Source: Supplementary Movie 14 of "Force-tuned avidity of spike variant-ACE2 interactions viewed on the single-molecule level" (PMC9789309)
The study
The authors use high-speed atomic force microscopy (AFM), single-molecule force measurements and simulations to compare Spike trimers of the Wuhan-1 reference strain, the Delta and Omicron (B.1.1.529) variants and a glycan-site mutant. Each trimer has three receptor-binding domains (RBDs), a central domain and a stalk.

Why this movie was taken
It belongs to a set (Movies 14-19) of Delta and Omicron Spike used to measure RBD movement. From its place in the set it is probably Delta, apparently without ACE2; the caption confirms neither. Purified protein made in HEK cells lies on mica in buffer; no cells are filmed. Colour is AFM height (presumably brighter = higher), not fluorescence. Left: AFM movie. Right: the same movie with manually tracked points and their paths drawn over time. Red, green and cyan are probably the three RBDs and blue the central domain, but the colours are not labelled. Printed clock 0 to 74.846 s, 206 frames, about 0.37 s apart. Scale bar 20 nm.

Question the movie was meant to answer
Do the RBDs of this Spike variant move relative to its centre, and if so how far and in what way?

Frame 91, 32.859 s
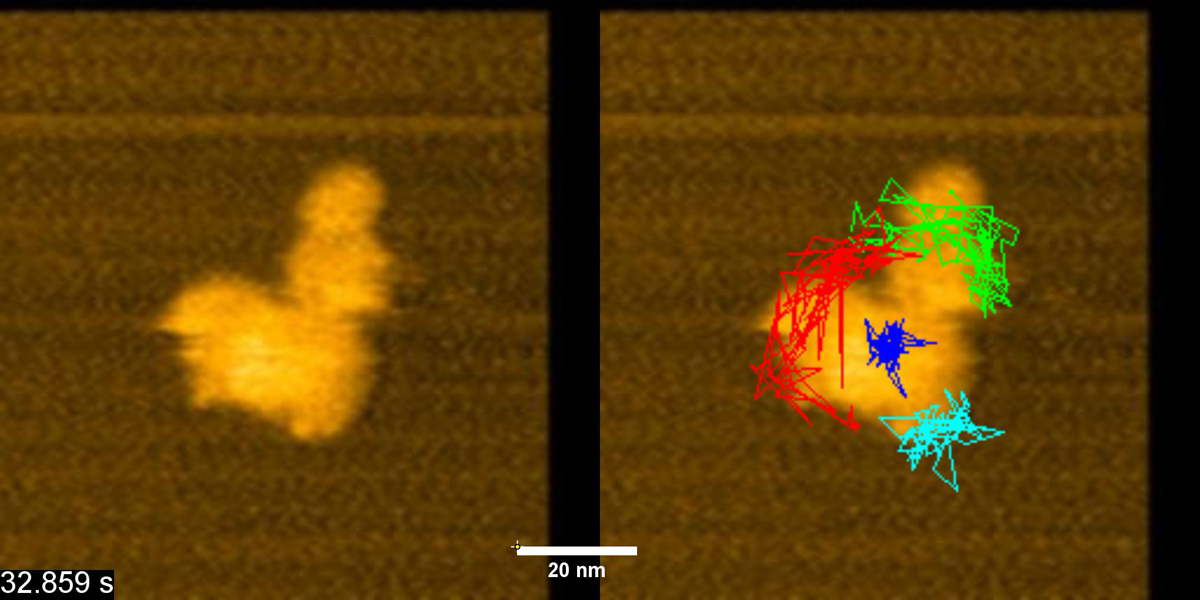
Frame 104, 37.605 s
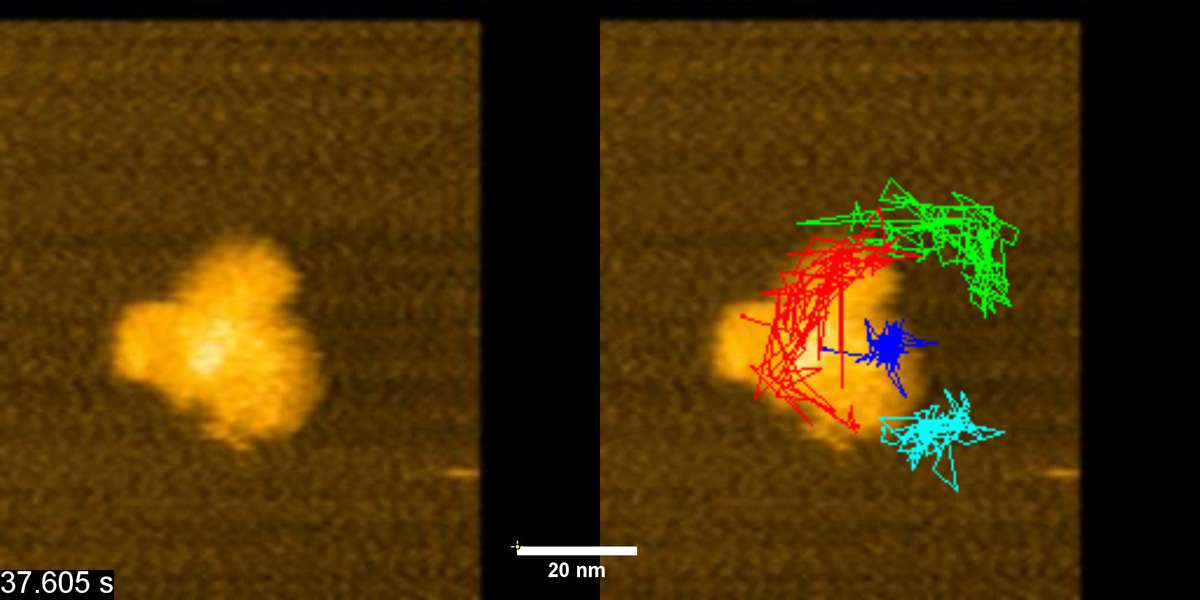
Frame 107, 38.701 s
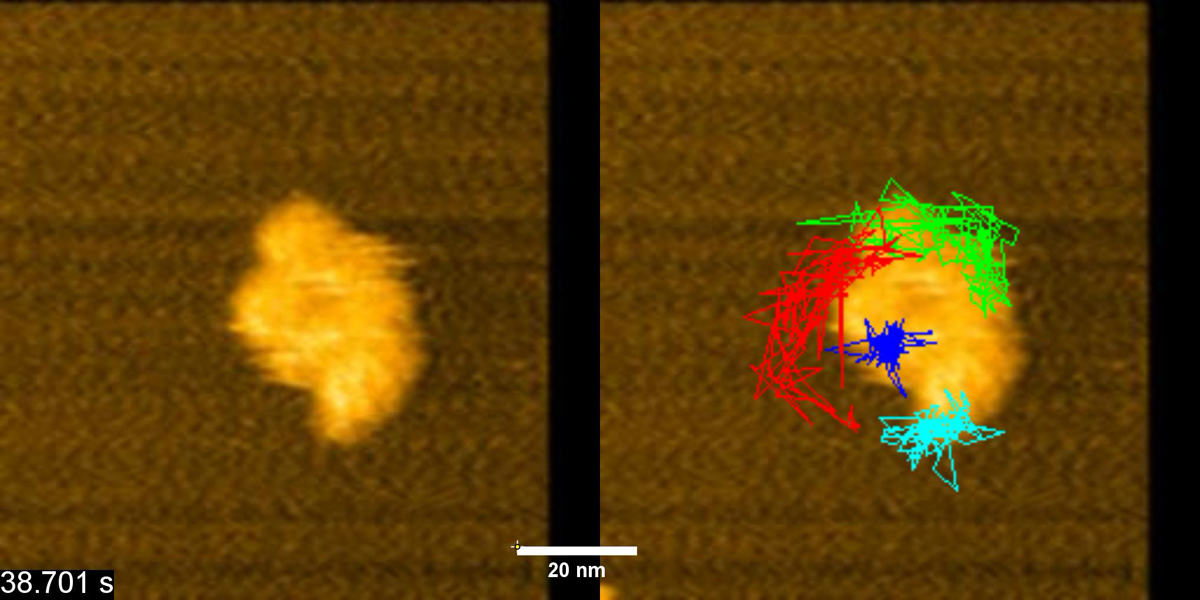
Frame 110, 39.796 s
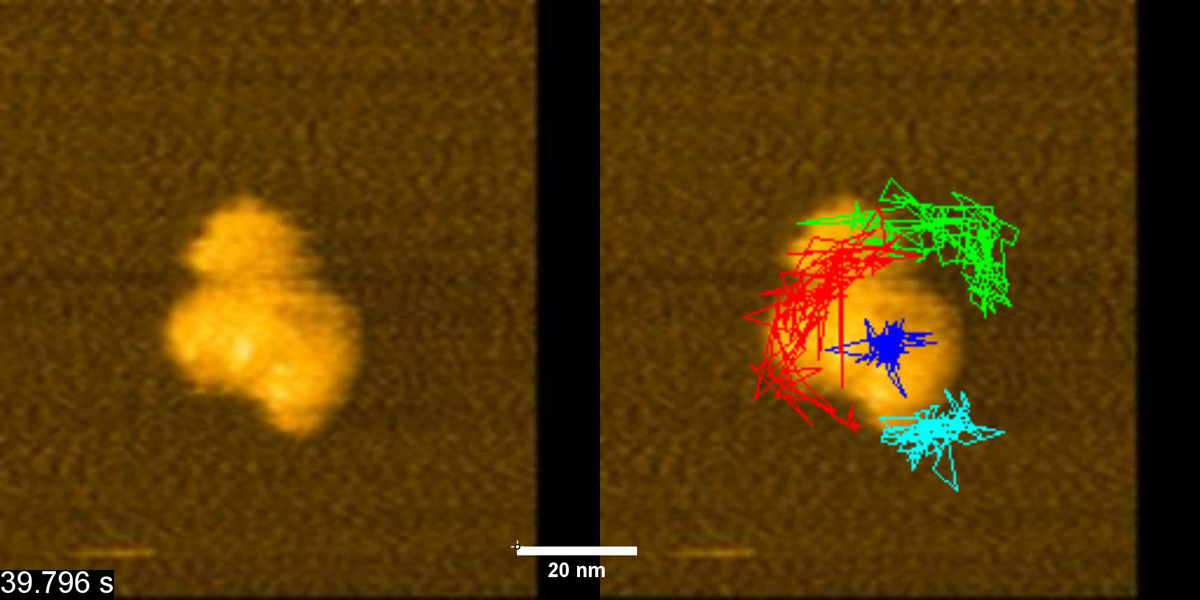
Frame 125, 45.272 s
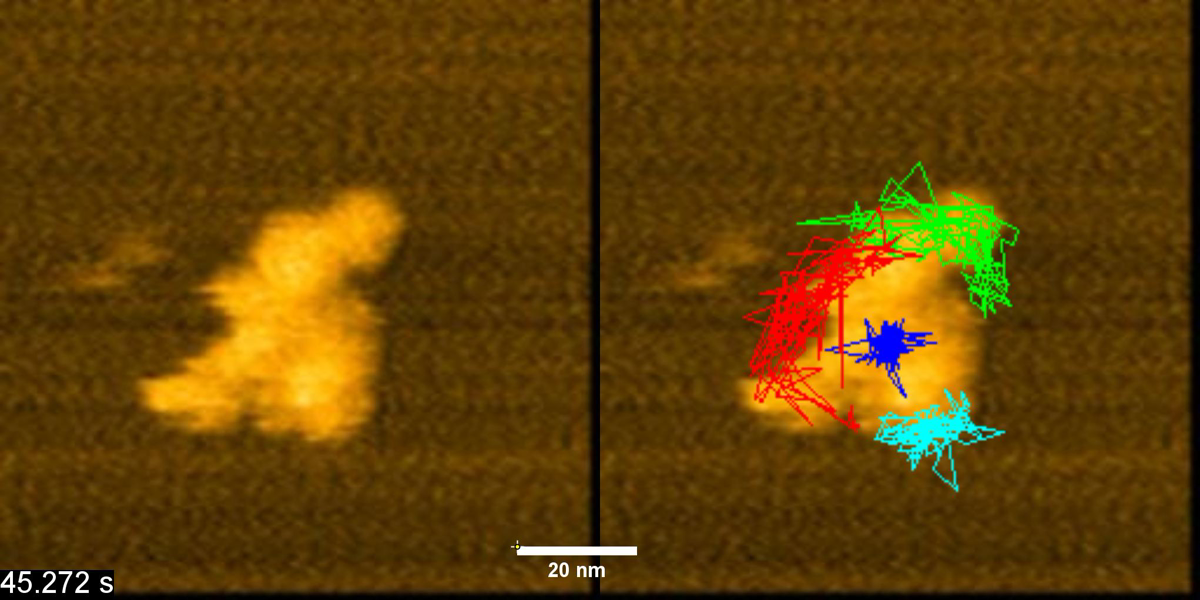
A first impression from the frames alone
One arm repeatedly extends into a chain of beads and recoils. Seen: the upper arm becomes a two-lobed chain at 32.9 s, with lobes about 12 nm apart and the outer one about 28 nm from the tracked core. It extends again at 41.3 s (tracked tip about 32 nm) and at 45.3 s, and shortens within about a second or a few seconds each time. Known: an RBD up/down hinge moves the domain only a few nanometres. Inference: the reach needs more than RBD hinging. RBD and NTD could separate on S1 linkers, a protomer could splay, or the tip could stretch the arm. Recurrence with recovery argues against one-off damage. A reversible bead-on-string S1 state is not in the background and would matter for receptor search range.

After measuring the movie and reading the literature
A spike arm briefly stretches, sometimes two-lobed
In one filmed Delta coronavirus spike, one arm reaches more than 28 nm from the centre in 36 of 206 frames and shortens again within one to five frames, sometimes looking like two beads in a row; the long reach is already plotted by the authors, and what the beads are is untested.

The first reader saw the upper arm of a spike stretch into a chain of beads and recoil. The stretching is real. The arm's outline usually reaches 23 nm from the tracked centre but exceeds 28 nm in 36 of 206 frames, in 19 bouts of one to five frames. The bouts run from frame 17 to 140, beyond the quoted window, then stop. The largest tracked distance is 31.4 nm, at frame 114.

Beading is rarer: 19 of 206 frames are necked, 15 with two height peaks. Frame 91 is best, with two lobes 10-12 nm apart and smooth edges. In the next frames the arm is one elongated lobe. An AFM image is built line by line, so an arm that moves during the scan can be drawn longer or twice. Frames 114, 123 and 125 are sheared; 119 and 120 are cut by dark bands. I therefore asked whether both lobes lie on the same scan line. They do in 123 and 124, weakly in 125, and not in 114 or 121. The beading is partly scan motion.

The step to a new bead-on-string state is too strong. The paper tracks the end of the arm and models RBDs on mica about twice as far out as in open cryo-EM structures. Supplementary Fig. 2a, with exactly 206 Delta frames, already plots distances to about 31 nm, and Wuhan reaches much the same. The nearest other paper opened, from the same group, gives 10-40 nm for Wuhan, suggests surface contact promotes wide extension, and discusses an extended trimer form. What is left as new is the two-lobed look and the timing.

The behaviour varies between molecules. Reach over 28 nm occurs in 21% of Movie 14 frames, 5.8% of Movie 1 and 7 of 212 frames of Movie 16, but in none of Movies 15 and 17. N234Q stays compact. One molecule per film cannot support a variant difference.

Cause and lobe identity are untested. The core does not shrink as the arm grows, which fits spreading on mica but also double drawing or an attached particle; ACE2 on an arm makes a similar extra bead in Fig. 2a. I favour an opened S1 arm at the long end of its known range (about 55%). Reversible separation of two S1 domains remains possible (about 15%). Raw heights, domain-specific Fabs and rotated scans would decide it.

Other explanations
1. Arm motion during the slow scan lengthens or duplicates one lobe: about 25% as main cause of the beading, probably contributing in 114, 119, 120, 123. For: sheared edges and dark bands, extra area without core loss, no same-row lobes in 114 and 121. Against: smooth edges in 91; same-row lobes in 123, 124 and weakly 125.
2. Tip force or mica adhesion pulls the arm out: about 10% as main cause; mica very probably contributes. For: the later paper says wide extension occurs in contact with a surface. Against: authors report no noticeable dragging and use N234Q as control. Force was not varied here.
3. Another particle sits on the arm end: about 10%. For: Fig. 2a shows that ACE2 on an arm looks like an extra bead; small particles drift by at frames 1, 121, 122, 125 (supplied frames); area increases. Against: ACE2 is apparently absent (the caption does not confirm it), and the arm lengthens gradually over 90-93 and repeatedly.

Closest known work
PMC9789309 (source; opened): same movie, same arm-end distances to about 31 nm in Supp. Fig. 2a; no description of free-arm lobes or recoil.
PMC13528683 (nearest other paper; relevant passages opened): same group, HS-AFM of ancestral and nine variant spikes; apex extension 10-40 nm for Wuhan, Delta mean 18.22 +/- 3.35 nm, arc-like movements, an extended prefusion form exposing the trimer interface (citing Costello et al. and Stuible et al., not opened). Left as new: only the occasional two-lobed look of a free arm and the per-event timing.
PMC7883093 and PMC8420505: seen in search only, not opened.

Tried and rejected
First reach measurement used a wrong core position; replaced. Lobe volume or nm height: rejected, colours saturate and background varies. Mass moving from core to arm: no core loss found, which neither proves extrusion nor excludes double imaging. By-eye claim that 121 shows both lobes on shared scan lines: rejected by a check (0 of 72 rows). First same-row and Movie 16 scripts failed, rerun in a check. The neck detector used a fixed pixel blur, so Movie 1 (8.55 px/nm) is blurred less in nm. Repeated frames: none (minimum frame difference 15).

